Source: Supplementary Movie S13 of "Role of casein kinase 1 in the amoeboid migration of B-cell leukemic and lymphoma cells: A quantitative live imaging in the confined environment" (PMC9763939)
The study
The authors confine human B-cell leukemia and lymphoma cells under an agarose gel, film them live, and test how kinase inhibitors, chemokines and adhesion molecules affect their shape and movement.

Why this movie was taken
To look at cell shape and membrane vesicles in more detail than nuclear tracking allows. MEC-1 cells (a chronic lymphocytic leukemia line) were stained live with CellBrite Steady 650, a dye used to show the plasma membrane and endocytic vesicles; signal is shown black on a light background. By the caption, three recordings are given: DMSO control, 10 µM PF670462 (inhibitor of casein kinase 1), and 10 µM Y27632 (ROCK inhibitor). They appear to play one after another, with the clock restarting each time. Widefield images, 10 s apart, 40 frames each; the clock runs 00:00 to 06:30 (min:s, although labelled "s"). Scale bar 20 µm.

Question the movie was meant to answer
How are the stained membrane and vesicles distributed in confined cells over time, and does either inhibitor alter this or the cells' shape?

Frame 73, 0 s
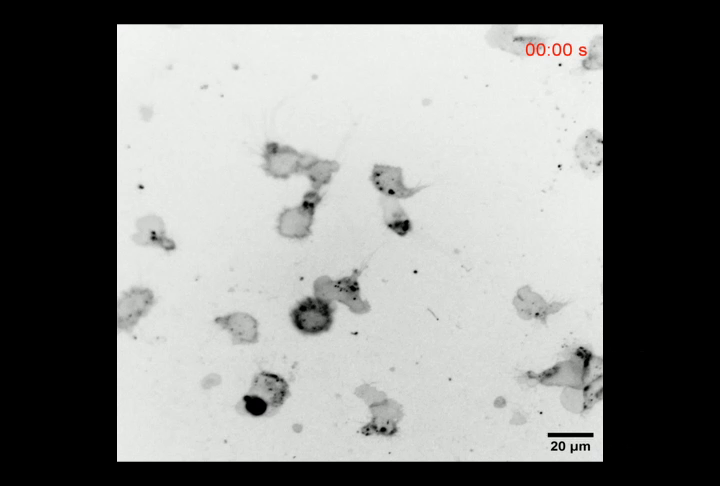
These are MEC-1 leukemic B cells squeezed under agarose, where a lymphocyte can crawl in amoeboid fashion: in such cells, actin polymerisation or pressure-driven blebs generally push out the front, while actomyosin contraction, promoted by ROCK, pulls in the rear, or uropod. CellBrite marks the plasma membrane and, once membrane is internalised, the endocytic vesicles, so it reports both outline and membrane traffic. The experiment asks whether blocking casein kinase 1, which is linked to cell polarity and migration, or ROCK changes these; this first recording is the DMSO control, as its opening title card states.

Many cells are already polarised. Their vesicles gather at one pole, often in a narrow neck or tail, while the opposite pole spreads as a smooth, faintly stained, vesicle-poor lobe, probably the leading edge. Fine membrane threads trail from several narrow ends, as in the isolated cell near the lower right cluster; these look like retraction fibres, left where a withdrawing rear still adheres, though one frame cannot prove direction. Not every cell is polarised: one rounded cell carries vesicles all around its periphery, touching a lobed, elongated neighbour. The compact, intensely stained body against another cell may be a dying cell or dye-loaded debris, since compromised membranes take up much dye.

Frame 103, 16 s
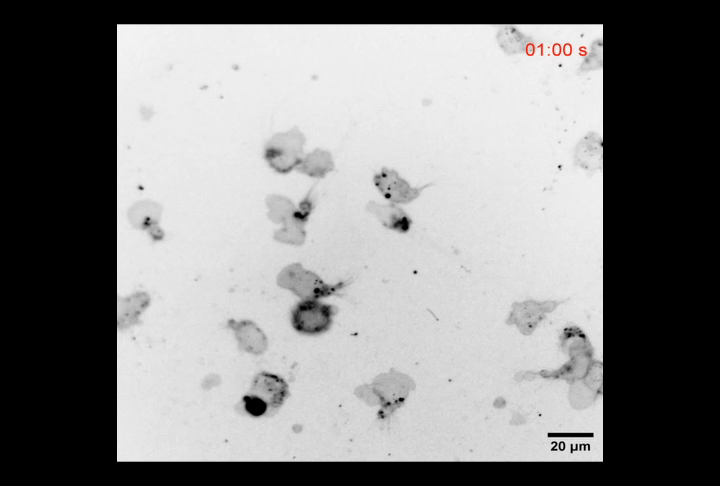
Over this minute the control cells crawl, and their movement confirms the polarity guessed earlier: faint, vesicle-poor lobes lead, while vesicle-rich necks trail. The cell touching the rounded one shows it best. Within about 20 s it withdraws the lobe on its far side, leaving fine threads, then pushes its remaining lobe forward about 15 µm while its vesicles collect in the narrowing rear. This probably reflects one front winning over another, with actomyosin contraction pulling in the loser. The threads do therefore behave like retraction fibres.

Fronts can also divide: a neighbour further up splits its broad lobe in two from about 40 s, yet keeps its vesicles in one neck, so the rear seems more stable than the front. The lower cell widens its lobe as its vesicle cluster is drawn in behind. Membrane recycling or rearward cytoplasmic sorting could each hold vesicles there.

The rounded cell stays put, gaining only a small bleb-like bump; the cell with the intensely stained body barely changes.

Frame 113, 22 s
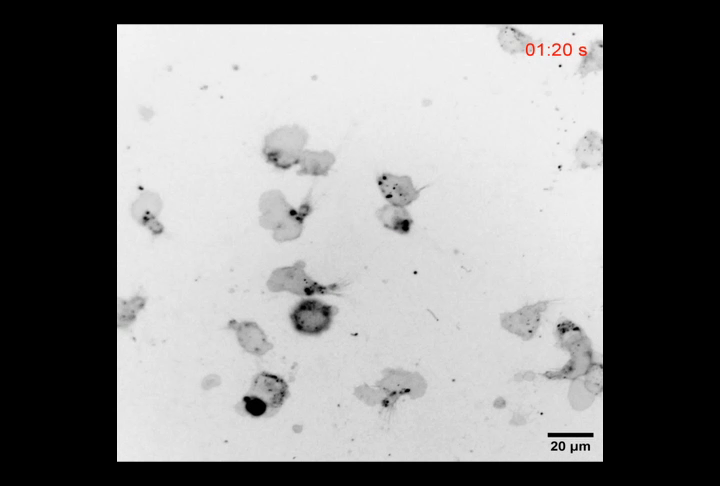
The control cells keep crawling by turning over their fronts while their rears follow. The cell beside the rounded one moves off far enough to open a gap, with its vesicle-rich rear sliding after the lobe and fine threads still trailing. That contact was therefore weak or short-lived. In the lower cell, the broad lobe spreads about 5 µm in 20 s as the vesicle cluster is drawn up to its base. The faint patch against its other side keeps its shape and place while the cell slides along it, so it is probably a separate fragment or neighbour rather than a second lobe. The divided front seen earlier was temporary: its cleft largely fills as the two lobes spread together, still sharing one vesicle-rich neck.

Vesicle-poor lobes do not always lead, so I should soften that rule. In the central pair, the lower cell withdraws its faint lobe and becomes more compact, while its neighbour's threadlike tail shortens although its largest vesicles lie at the opposite pole. Vesicle position is thus not a perfect rear marker; that neighbour may be repolarising.

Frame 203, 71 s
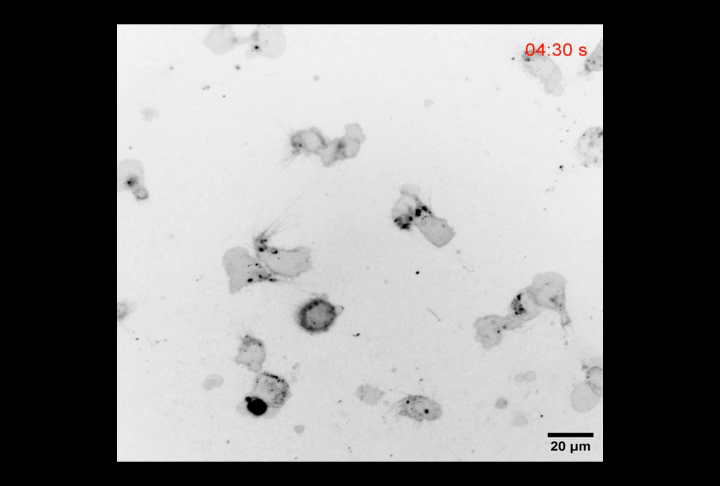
The control cells steer by redirecting a labile front around a longer-lived rear. In the cell whose front had divided, one lobe wins: the other shrinks to a stub by about 01:40 and is gone by 02:00. The winning lobe then swings toward the cell leaving the rounded one, meets it between about 03:10 and 03:20, and extends back along the contact. The cell thus makes nearly a U-turn while its vesicles stay in one neck and its retraction fibres stretch out. Contact may have redirected protrusion, but the turn began before they touched.

The upper cell of the central pair completes its repolarisation: the old tail disappears, vesicles gather at the opposite pole where new threads form, and a vesicle-poor lobe slides past its neighbour. So vesicle position there marked the coming rear, consistent with rearward membrane sorting, though it need not cause polarity.

The lower cell crawls clear of the faint patch beside it, which stays put, then becomes compact with scattered vesicles by 04:00, so polarity can lapse. The rounded cell remains immobile.

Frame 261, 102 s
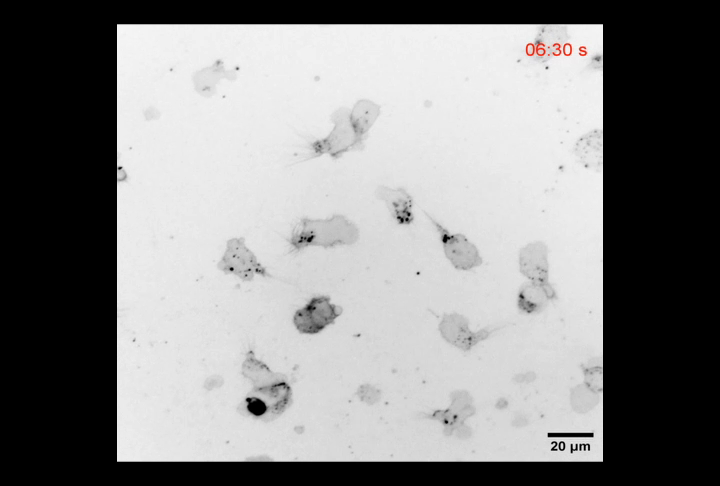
The rounded cell, immobile until now, may be entering anaphase. At 04:30 its vesicles still ring a clear centre; by 04:50 a vesicle band crosses the cell, which then lengthens from about 19 to 20 µm and narrows from 16 to under 15 µm by 06:30, with a shallow dent on one side. A mitotic spindle could clear the centre and stretch the cell as it elongates, but no waist forms, so a cleavage furrow is not shown. The band could instead be the old ring's flank, left inside as the surface swells past it, and without a DNA label death or simple shape change remains possible. Mitotic rounding would explain why this cell never crawled.

Elsewhere, the control cells release their contacts. The central pair parts by about 05:30 with their vesicle-rich rears facing each other; the repolarised cell that slid past its neighbour draws a long thread out of the old contact, while the other pushes a faint lobe the opposite way. The cell that made the U-turn curls its front away from its neighbour; its vesicle-rich rear then slides along behind by roughly 15–20 µm, probably through contraction and loss of adhesion. The left-behind neighbour loses its broad lobe as its vesicles scatter. Conversely, the compact lower cell regathers its vesicles opposite a new lobe within about a minute, so lapsed polarity can be rebuilt; that front forks again after 06:00.

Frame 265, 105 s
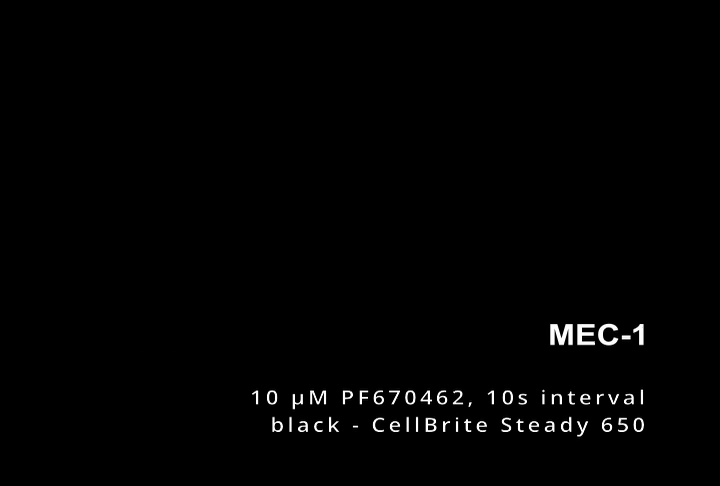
No cells are visible in this interval: the DMSO recording has ended, and the title card introduces MEC-1 cells in 10 µM PF670462. The end of the first recording leaves the rounded cell's possible division unconfirmed.

PF670462 mainly inhibits casein kinase 1 δ and ε, which in other work phosphorylate Dishevelled downstream of Wnt-5a and ROR1, a pathway that supports motility and chemotaxis in chronic lymphocytic leukemia; the inhibitor itself blocked polarity acquisition and chemotaxis of such cells [PMC7730698]. If MEC-1 cells need this activity to coordinate front and rear, treated cells might hold a front less persistently, scatter their vesicles, or fail to release their rears and draw out longer tails. If lobes still turn over while cells travel less, coordination rather than protrusion itself would be the likelier target. The next cells are presumably a different population, so differences will be between samples, not a response seen in the same cells, and control cells also lost polarity briefly.

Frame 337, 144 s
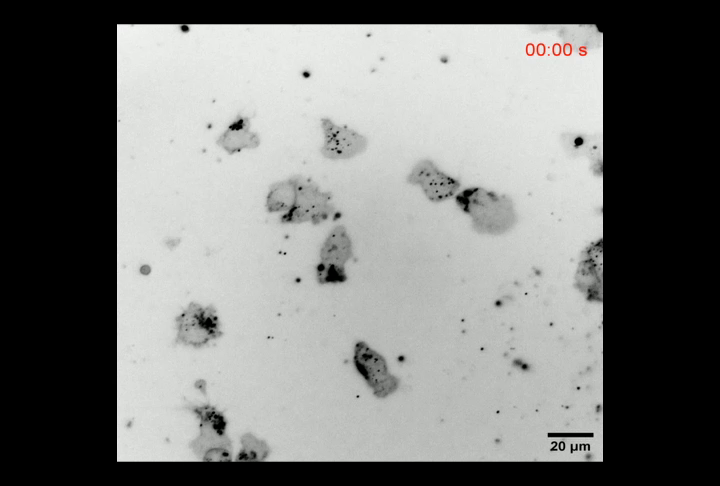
The PF670462 recording opens here, at 00:00, and these MEC-1 cells still establish front-rear asymmetry with casein kinase 1 δ/ε inhibited. In the touching pair, one cell packs its vesicles into the pole at the contact and spreads a broad, faint lobe away from it; the cell below the large central one has a similar vesicle-rich pole. The inhibitor therefore has not abolished vesicle sorting, though a single frame cannot tell which poles lead or whether the cells move.

Other cells look less ordered: the pair's second cell scatters its vesicles, and a cell on the left has a ragged edge with short projections all around. The large central cell has a round, clear area outlined by membrane dye, more likely an overlapping neighbour than its nucleus, since this dye marks the plasma membrane. Only short threads leave the vesicle-rich poles, so the long tails expected from failed rear release are not evident. Many stained particles lie outside cells, possibly shed membrane, dead-cell fragments or dye aggregates.

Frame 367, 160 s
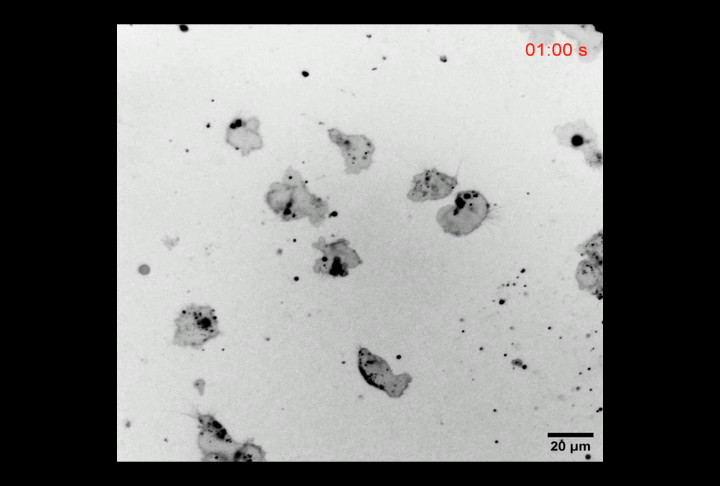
With casein kinase 1 δ/ε inhibited, these cells still protrude and retract vigorously, but several spend that activity redirecting or competing fronts rather than travelling. In the touching pair, the cell with packed vesicles withdraws its broad lobe within about 40 s, leaving short retraction fibres where its edge had been, and extends a new lobe along its partner's side. Its vesicles stay near the contact, so the front turns faster than the vesicle pole. The partner likewise withdraws one lobe and pushes out another while its vesicles remain scattered.

The cell below the large central one shortens its faint lobe, sends out several side lobes and hardly advances, probably because no front wins. Persistence is not lost everywhere: the upper central cell advances roughly 5–7 µm, narrowing its rear into a neck, and the elongated lower cell extends its front about 5 µm. The ragged cell stays put. Control cells also turned sharply, so one minute cannot establish a drug effect.

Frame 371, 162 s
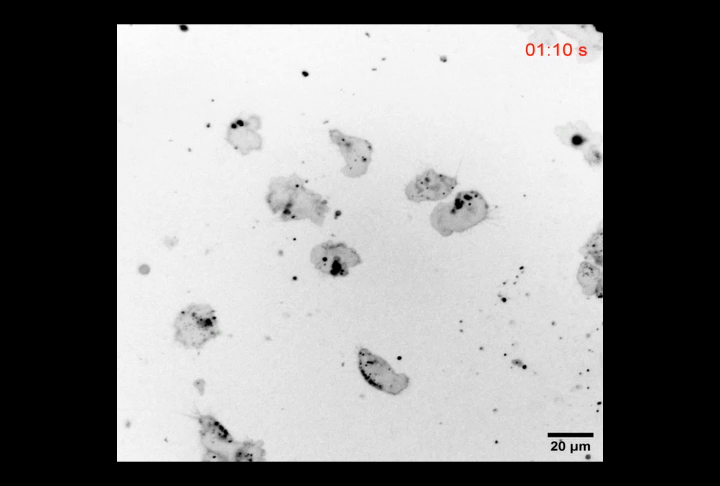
Within 10 s, the casein kinase 1-inhibited cells remodel their fronts while their vesicle poles hardly move, so protrusion is still much faster than rear displacement. In the touching pair, the cell with packed vesicles pushes its new lobe out about 3 µm along its partner, with a small rounded bulge at the tip, while its fibre-bearing far edge stays nearly fixed. This is probably local actin growth or a pressure-driven bleb, which the dye cannot distinguish.

The cell below the large central one fuses its ragged side lobes into one smooth margin, as a control cell's cleft once filled, so its competing fronts were short-lived. In the large central body, the upper lobe withdraws by roughly 3 µm just as the outlined part beside it spreads a faint margin of its own, as expected if these are two touching cells acting independently.

Several of the smallest stained particles outside the cells change position relative to one another without any cell touching them, probably by Brownian motion, so at least those are loose in fluid rather than anchored membrane remnants.

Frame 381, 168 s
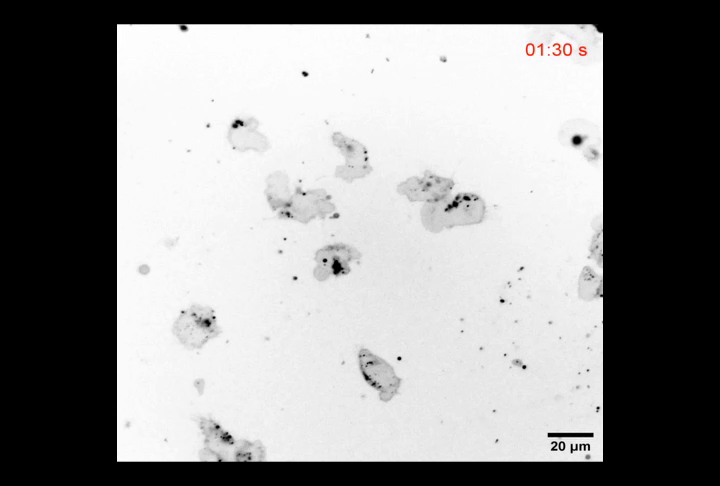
Protrusion keeps outpacing travel in these casein kinase 1-inhibited cells. The cell below the large central body shows this most sharply: between 01:20 and 01:30 it pushes out a smooth, round, faintly stained lobe about 6–7 µm wide, right beside its vesicle cluster. Its speed and shape suggest a pressure-driven bleb, though an actin marker would be needed to tell. The smoother margin I described was therefore only a pause, and a vesicle-rich side can still protrude.

The large central body now shows two outlines meeting at a vesicle-bearing waist, so it is probably two cells. The smaller pushes a faint, vesicle-poor lobe up by about 3 µm, while the other advances its far end by 2–3 µm in a different direction. The elongated lower cell withdraws its front and starts a smaller lobe at an angle to it.

The touching pair is better coordinated. The cell with packed vesicles extends its lobe about 4 µm, and its far edge now retracts about 2 µm, leaving fibre remnants outside; rear release is thus still possible under the inhibitor.

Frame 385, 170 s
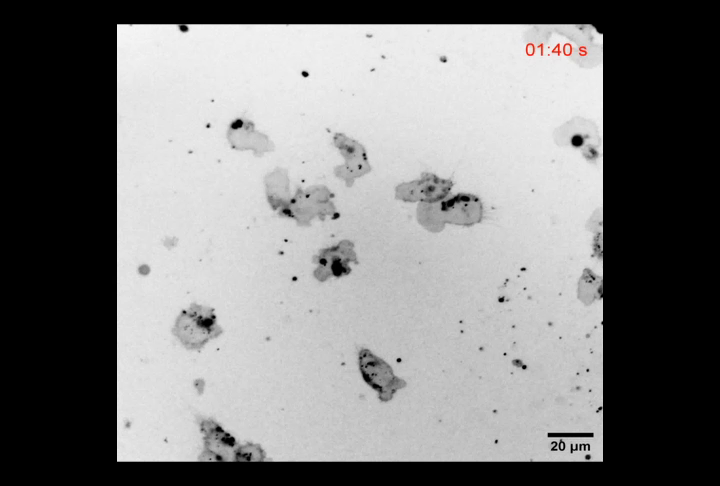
These casein kinase 1-inhibited cells keep starting new fronts beside existing ones, and several fork rather than advance. The elongated lower cell adds a small, vesicle-free lobe, about 2–3 µm long, beside its older one. Its vesicles stay along one flank and its fibre-bearing pole stays put, so the two fronts now compete. The cell below the large central one keeps the round lobe from the last interval, while its thin extension on the opposite side gives way to a rounded lobe reaching upward. Its vesicle cluster does not move, so protrusion sites probably form locally, without one site suppressing the others.

The touching pair's packed-vesicle cell remains coordinated: its lobe gains about 2 µm as its far edge withdraws about 1 µm from its fibres. The upper left cell also extends its faint lobe about 2 µm away from its vesicles.

The whole field, background included, darkens, so the stronger vesicle signal is not evidence of new endocytosis.

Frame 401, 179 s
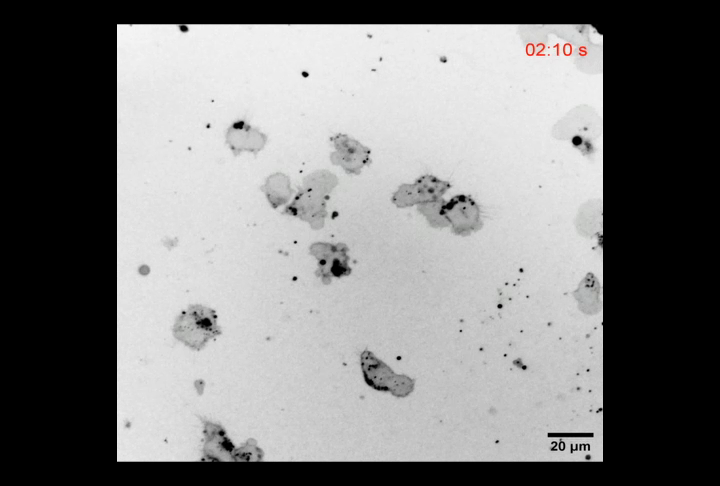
The casein kinase 1-inhibited cells resolve some front competition here, so forking is not a fixed defect. In the elongated lower cell, the two fronts merge within 10 s into one broad lobe, which advances about 4 µm by 02:10 while vesicles stay along its flank and the rear moves little. The cell below the central pair keeps swapping lobes around an unmoving vesicle cluster and ends with a new small bulge.

A gap now opens between the two central cells along their vesicle-bearing contact, which settles that they are separate. The vesicle-richer one spreads a broad faint lobe away from the gap, while the smaller one draws in its front.

The touching pair also parts along much of its contact. The packed-vesicle cell's presumed lobe shrinks while a new one swells beyond a persisting dark margin, suggesting a bleb outside the old cortex. The upper left and upper central cells withdraw their fronts and become compact, as some controls did.

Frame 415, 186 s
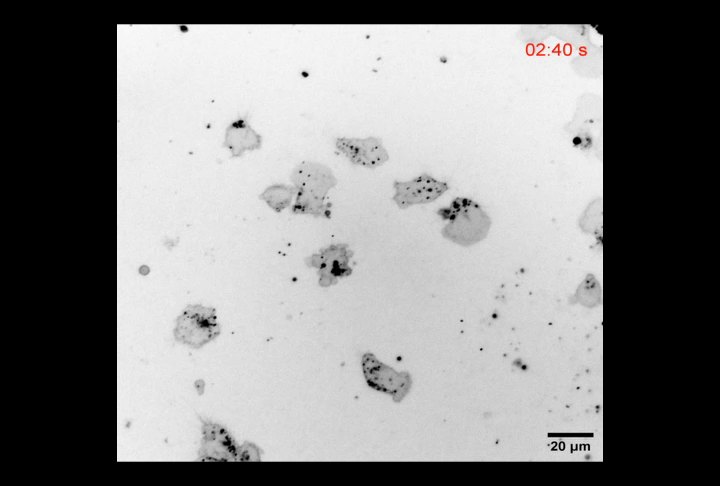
Some casein kinase 1-inhibited cells now resolve competing fronts and rebuild polarity within about 30 s. The packed-vesicle cell reverses: the lobe it had pushed along its partner withdraws about 9 µm into a narrow, vesicle-rich stub, while the opposite side spreads about 5 µm into one broad, faint lobe past its old fibre-bearing edge. The pair is then fully separated. Contraction may have collapsed the losing front and helped pressurise the winner. The new lobe persists and its inner dark margin fades, so even if it began as a bleb, it became a stable front.

The vesicle-richer cell of the separated "large central" pair similarly withdraws its lower lobe as its upper one gains about 3 µm. The upper central cell, compact before, advances about 8 µm with its rear lagging.

Rebuilding is not universal. The elongated lower cell loses its merged front and starts another at an angle, as its flank vesicles disperse; the cell below the central pair keeps blebbing around a fixed vesicle cluster.

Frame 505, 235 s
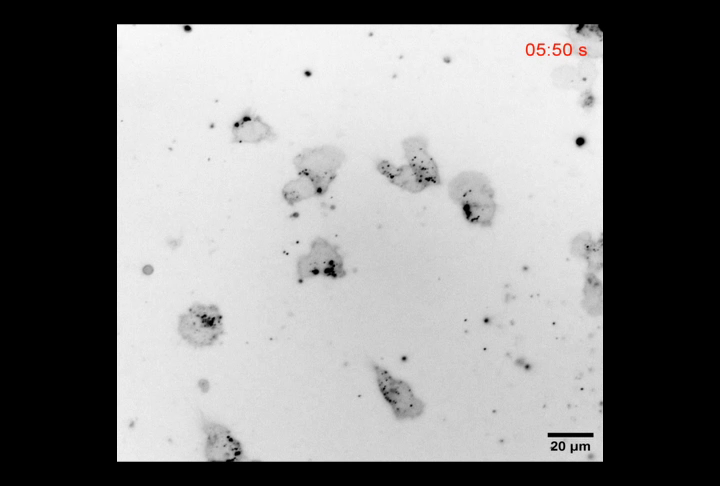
These casein kinase 1-inhibited cells swing or rebuild fronts around slow vesicle poles, so polarity persists even when they travel little. The packed-vesicle cell shows it best: from 02:40 to 05:50 its broad lobe sweeps from one side of the cell to nearly the opposite side, while its vesicle cluster moves only about 6 µm. The sweep is not smooth: at about 04:40 the front forks, and by 05:00 the newer lobe has taken over as the older one shrinks. This recalls the control cell's U-turn, and probably reflects new growth on one flank of the front as the other retracts.

The cell below the central pair blebs less from about 04:10 and builds one faint lobe opposite its unmoved vesicles; defocus hides fine edges from about 03:00, but its margin is still smooth when focus returns near 05:40. The elongated lower cell holds one direction, narrowing its fibre-bearing rear as the whole cell advances roughly 7 µm.

Contacts also form: the upper central cell stretches to meet the packed-vesicle cell's former partner by 04:10, and the separated central pair touches again. The upper left cell extends a lobe, then withdraws it.

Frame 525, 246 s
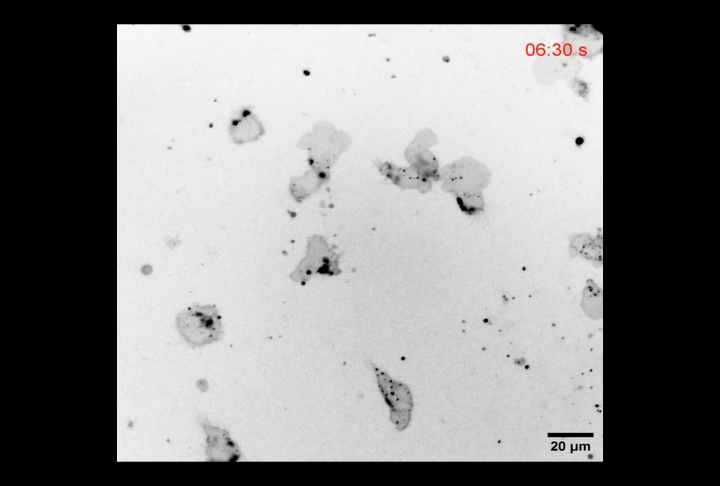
The casein kinase 1-inhibited cells end this recording still able to couple front to rear. The packed-vesicle cell, which had mostly swung its front around a slow rear, now travels: its broad lobe advances about 6 µm while its vesicle-rich pole narrows, draws in by roughly 5 µm and leaves retraction fibres. Its front reaches its former partner again by 06:30. The upper cell of the central pair pushes a faint lobe about 10 µm away from its partner, its vesicles staying in the narrowing neck. Membrane sorting and rear contraction therefore both seem to remain possible under the inhibitor.

Others still redirect. The elongated lower cell pushes a lobe about 5 µm past a dark constriction, perhaps a bleb beyond the old cortex, but its fibre-bearing rear stays anchored. The cell below the central pair keeps its opposing front but grows a second lobe beside its fixed vesicles. The upper left cell stays compact. Over the whole recording, nine of these cells moved a median of roughly 10 µm net, against about 30 µm for nine controls, so coordinated steps add up to little travel, although each condition is one small field.

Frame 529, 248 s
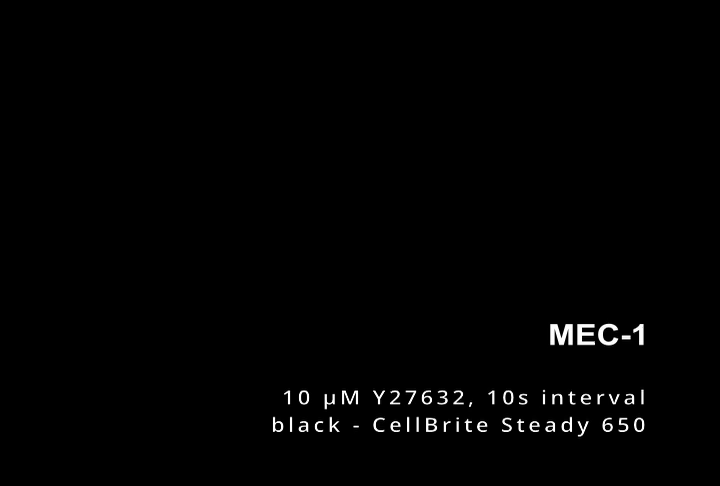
No cells are visible here: the PF670462 recording has ended, and the title card introduces MEC-1 cells in 10 µM Y27632.

ROCK normally raises myosin II activity, by phosphorylating its light chain and restraining myosin phosphatase, so Y27632 should weaken cortical contraction while leaving much actin polymerisation intact. In T cells and other leukocytes, ROCK inhibition often leaves the rear stuck and drawn into a long tail while the front keeps protruding, although in T cells most tails eventually retracted and the cells moved on, slightly slower and straighter than controls [PMC2808253].

The next cells can therefore test earlier guesses. If contraction pulls in the rear and suppresses losing fronts, tails should lengthen and several protrusions coexist. If the round, fast lobes were pressure-driven blebs, they should become rarer; broad lobes that persist would point to actin-driven growth. Vesicles that still gather at one pole would argue that ROCK-driven contraction is not essential for sorting them. Again, this is presumably a separate population, so any differences are between samples.

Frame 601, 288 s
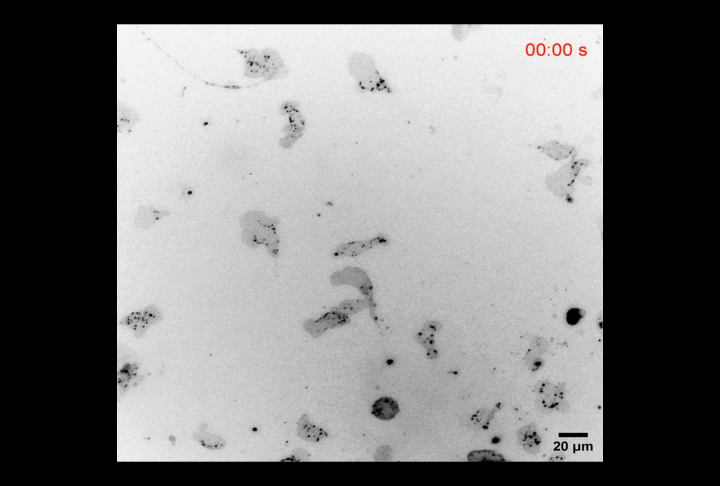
The Y27632 recording opens here, and these MEC-1 cells still form front-rear asymmetry with ROCK inhibited. One upper cell packs its vesicles into a pole opposite a broad, faint lobe, and the curved central cell keeps its lobe vesicle-poor while vesicles lie in its neck and tail. Full ROCK activity is therefore probably not needed to sort vesicles, although a single frame cannot show which ends lead.

Some rears look as expected from weak contraction: the curved cell tapers into a beaded tail roughly 30 µm long, and a beaded thread of about 100 µm runs to the upper left cell, though its owner is uncertain. Both could be membrane drawn out from rears that failed to release, but controls also made threads, and many cells here are compact and tailless.

Polarity varies: the elongated central cell carries vesicles at both ends, and several lower right cells scatter theirs. The round, heavily speckled cell could be mitotic or dying; the intensely stained body is probably dead.

